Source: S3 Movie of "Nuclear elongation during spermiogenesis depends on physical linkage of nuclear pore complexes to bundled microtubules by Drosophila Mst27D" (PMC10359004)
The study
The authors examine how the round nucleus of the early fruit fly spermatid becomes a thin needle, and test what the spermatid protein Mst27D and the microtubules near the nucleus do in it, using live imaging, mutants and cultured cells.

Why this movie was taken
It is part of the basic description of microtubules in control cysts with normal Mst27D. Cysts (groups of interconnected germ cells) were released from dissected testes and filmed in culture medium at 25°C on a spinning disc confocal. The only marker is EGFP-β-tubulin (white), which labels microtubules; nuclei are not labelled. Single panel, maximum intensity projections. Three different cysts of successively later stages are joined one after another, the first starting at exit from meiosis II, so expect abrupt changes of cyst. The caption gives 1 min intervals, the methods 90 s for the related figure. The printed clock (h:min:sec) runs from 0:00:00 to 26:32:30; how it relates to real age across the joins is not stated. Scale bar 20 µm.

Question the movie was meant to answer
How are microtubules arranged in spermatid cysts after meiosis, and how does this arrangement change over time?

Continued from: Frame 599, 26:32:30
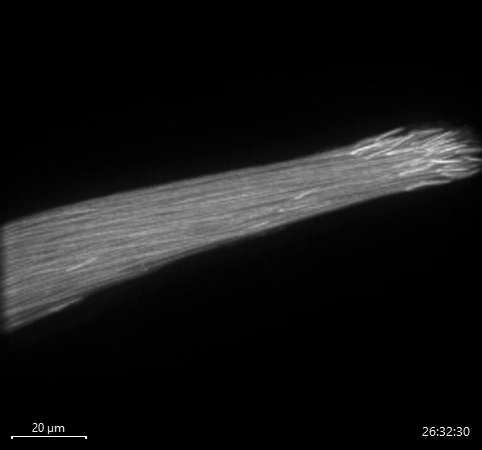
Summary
Sister spermatids, joined by bridges, replace their division microtubules with two arrays: one along the growing tail and one beside the nucleus, both associated with the basal body. In the first cyst, asters and spindles completed a division by about 0:50, probably meiosis II. The asters then shrank to small foci, and separate straight rods formed, strengthened until about 7:40 and persisted (about 3:30 to 8:47).

In the second cyst (8:52–17:42), basal bodies became concentrated toward one end and long parallel bundles ran tailward. Until about 14:06 the cyst mostly tumbled, bulged and changed shape; it then lengthened steadily from about 77 µm to about 99 µm by 17:29, when Y-shaped arms reached forward around nuclei that still looked round.

In the third cyst (17:45–26:32), splayed arms became paired strands or fingers by about 19:31 and then mostly single slender rods, about 7–10 µm long, while the head end narrowed from about 43 to 17 µm. Bundling of perinuclear strands beside narrowing nuclei is the likeliest reading, but nuclei were unlabelled. Cysts also bent and jumped as units, so not all movement was growth.

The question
The movie partly answers it. It clearly shows the order of arrangements: asters and spindles (0:00–0:50), small foci with separate rods (5:46, 8:47), polarised tail bundles (11:11–13:56), forward-reaching Y- or V-shaped arms (15:13–17:29), fingers (19:31–20:30) and needle-like arrays (26:22–26:32). The arms appear in two cysts, so they are probably a regular feature.

Three things remain open. Projection and the missing nuclear label leave one-sidedness and nuclear shape unproven here; companion movies of this study with labelled chromatin show such arms on one face of the nucleus, as expected for the dense complex (PMC7765066). Tubulin alone cannot separate axonemes from cytoplasmic bundles. The joins prevent continuous timing: how rods give way to tail bundles was not followed in one cyst, and the clock is not developmental age.

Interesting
1. Round spermatids keep and enlarge rigid rods apart from the presumed basal bodies (5:46–8:47). These could be stable bundles made on mitochondria, perhaps precursors of tail microtubules. I am confident they persist, but unsure of their origin. Label mitochondria, centrioles and growing plus ends, and measure tubulin exchange by photobleaching.

2. Stragglers far behind the heads still acquired needle-like arrays (22:06, 26:32). Array narrowing may therefore be largely intrinsic to each spermatid and not need placement in the head cluster. I am moderately sure, because flattened arrays can turn edge-on. Label histones and the head cyst cell, image in 3D, and displace single heads by laser cutting.

3. Cysts changed shape reversibly within minutes: groups of spermatids bulged out and withdrew (9:03–10:55, 17:47–18:04), and whole cysts swung (13:58–14:06) or jumped 10–30 µm (20:06, 22:56, 26:32), while arrays kept their spacing during the later jumps. Cyst-cell contraction could do this, but my confidence is low because drift is possible. Label cyst-cell actin and myosin, add fixed beads, and inhibit myosin.

